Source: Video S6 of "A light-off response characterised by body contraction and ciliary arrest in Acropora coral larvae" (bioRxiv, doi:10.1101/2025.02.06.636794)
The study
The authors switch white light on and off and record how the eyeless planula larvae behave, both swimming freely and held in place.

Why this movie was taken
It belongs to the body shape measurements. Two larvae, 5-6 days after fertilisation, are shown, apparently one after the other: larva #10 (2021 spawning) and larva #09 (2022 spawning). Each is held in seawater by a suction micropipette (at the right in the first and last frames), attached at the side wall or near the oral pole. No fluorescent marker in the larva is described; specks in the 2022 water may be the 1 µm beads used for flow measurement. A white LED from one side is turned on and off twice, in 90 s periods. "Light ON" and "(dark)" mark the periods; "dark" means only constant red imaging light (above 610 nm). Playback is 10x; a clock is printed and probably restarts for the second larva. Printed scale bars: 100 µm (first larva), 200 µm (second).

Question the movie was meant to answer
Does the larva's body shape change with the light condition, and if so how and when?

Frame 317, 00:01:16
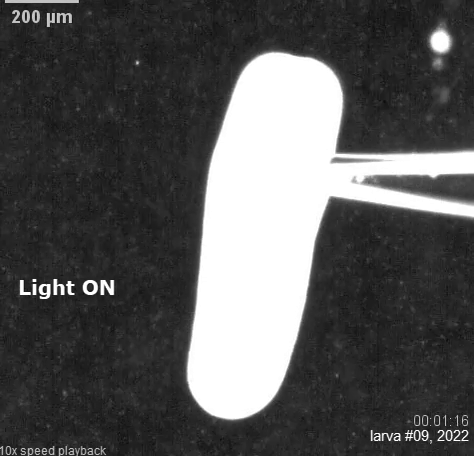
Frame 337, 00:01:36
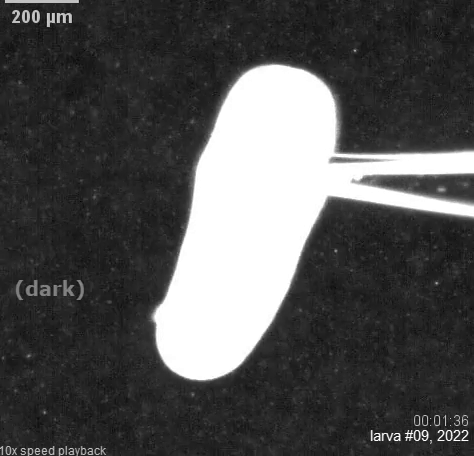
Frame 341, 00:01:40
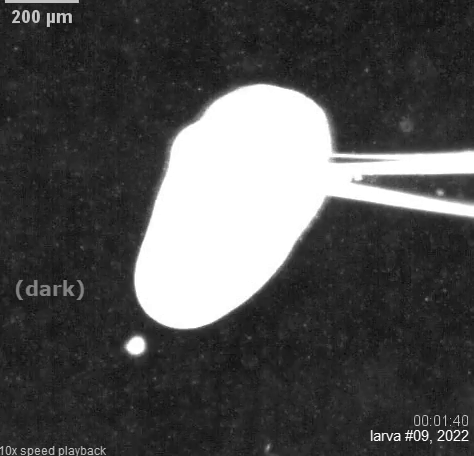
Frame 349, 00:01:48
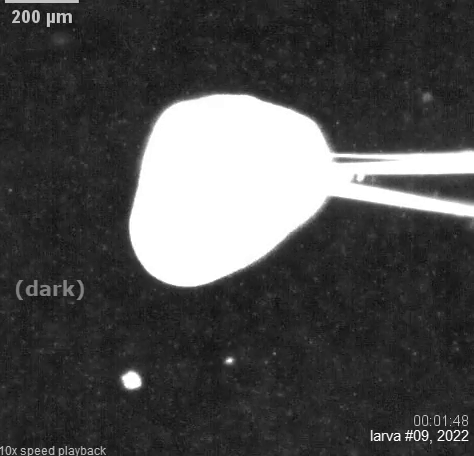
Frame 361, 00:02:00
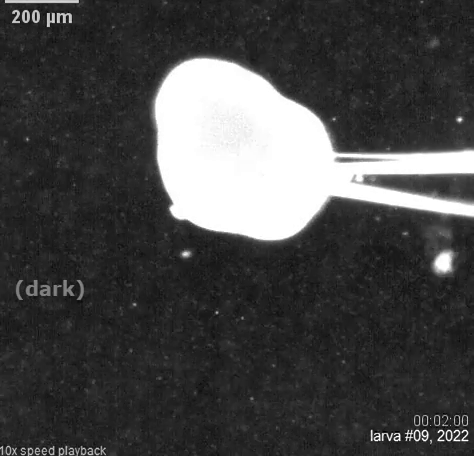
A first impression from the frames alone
Light-off turns a long rod into a near-sphere within about 25 s, at roughly constant volume. Seen: the body stays about 1,000 µm long until 01:28. After light-off it loses over a quarter of its length by 01:40 and is about 500 by 500 µm by 01:52-01:54. The width grows far beyond the rod's original 310 µm, so foreshortening or turning end-on cannot explain it. A second compaction follows in the next dark period (most compact near 05:28), and larva #10 shortens and thickens three times in a milder form. Inference: a whole-body contraction, probably longitudinal epitheliomuscular, is triggered by loss of light in an eyeless larva. A slim rod and a ball should differ in drag and swimming, so this could be part of how the larva brakes in the dark. No muscle or receptor is visible.

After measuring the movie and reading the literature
Coral larvae ball up when light goes off
When white light goes off, a held rod-shaped coral larva shortens and fattens into a lumpy ball within about 20 seconds, with at most a modest apparent loss of volume; the contraction is the paper's own main result.

What cannot be tested comes first: there is no sham-switch or constant-light movie, no second view, no muscle block, and the free-swimming movies S1 and S7 are too coarse to measure shape.

Larva #09 does what the first reader saw. Through 90 seconds of white light it is a rod, 986±12 by 343 µm. After light-off, half of the shortening is done in 10 s and 90% in 20 s; it ends about 594 by 438 µm, with length/width falling from 2.9 to 1.2. It is a lumpy ball, drawn out at the pipette. The widening, from at most 346 to 464 µm, rules out tilt as the whole cause, though tilt may add to the smallest outlines.

The response follows 7 of 7 light-offs in up to 4 held larvae: two in #09, three in #10, one each in S2 and S3. In the light periods of #09 the largest 20-s fall in length is 4.4%, against 39 and 19% in the dark. Measurements that run the other way: #09 was already shortening slightly before its second light-off, never regained its first length, and partly re-lengthened late in both dark periods.

'Roughly constant volume' was asserted, not measured. Treating outlines as solids of revolution, 4 of 7 events stay within 5%, but #09 twice and S2 once lose 7.5-19% depending on threshold, and the smallest single frame loses 21-27%. A constant-volume ellipsoid accounts for most of the fall in profile area in all six events compared, but leaves 3-6 points unexplained in those three. Tilt or fluid leaving through the mouth is not excluded there.

Muscle is plausible and named by the authors, but not imaged or blocked here. Braking by shape cannot be separated from ciliary arrest in the same interval (Figs 3 and S4).

The finding is the paper's headline: title, abstract, Fig. 5, Table S3 and the video legends report it in 12 larvae, with one weak responder. The published version adds drag and buoyancy (PMC13245902). Acropora tenuis stops swimming on a similar time scale after dimming (PMC7572417), and Nematostella planulae contract under neuronal control (PMC13499137). Only the rough volume check is left as new, and it is what one expects of a soft body.

A caution for re-use: the printed bar for #10 gives an area about six times below the 2021 larvae in Fig. 5B, and S2's about twice the largest 2022 larva. Ratios are safe; micrometres are not.

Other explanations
1) Tilt or turning end-on: sole cause <0.03 (346 to 464 µm width; wall resolved in S2); a contributor in the smallest #09 outlines, about 0.5. No orthogonal view exists to settle it. 2) Brightness or threshold artefact: present in S2 at switch-off (area 0.632 to 0.544 mm² at once) and excluded there; absent in #09 at the label change (993 to 990 µm), and the contraction holds at three thresholds; <0.02. 3) Spontaneous contraction coinciding with dark: <0.03, as light-period falls are at most 4.4%; but there is no sham control, and a slow shortening precedes the second light-off of #09. 4) Fluid expelled through the mouth: about 0.25 in strong contractions (#09, S2), not needed in #10. 5) Loss of ciliary pull on the pipette: would not widen the body; <0.02.

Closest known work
Nearest: PMC13245902 (opened by search terms), the published version of this paper: same finding, with drag and buoyancy proposed; what is left is only a rough volume check. PMC7572417 (opened by terms): Acropora tenuis larvae stop swimming after dimming, simulated with 20±10 s to stop as observed; the passages read report stopping, not shape. PMC13499137 (opened by terms): Nematostella planulae change length/width by nervous-system-controlled muscle contraction linked to swimming mode, and it cites earlier reports of drastic contraction to stimuli; different species, not light-off. PMC9884665 (abstract only): A. millepora opsins, possible receptors.

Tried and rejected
A first segmentation gave no output and one import failed; redone in a check. Sphere benchmark (-29% predicted, -32% seen in #09) replaced, because the body is not a sphere (ratio 1.24); the ellipsoid prediction is -25%, a poorer match, and is the one reported. Free-swimming shape in S1 and S7: not measurable. Braking by drag: not testable in held larvae. Late re-lengthening in the dark: real in #09's outline, similar late rises among Fig. 5A traces and drawn in Fig. 8; may partly be tilt reversing. S3's mask includes the pipette stub, so its volume is only indicative.

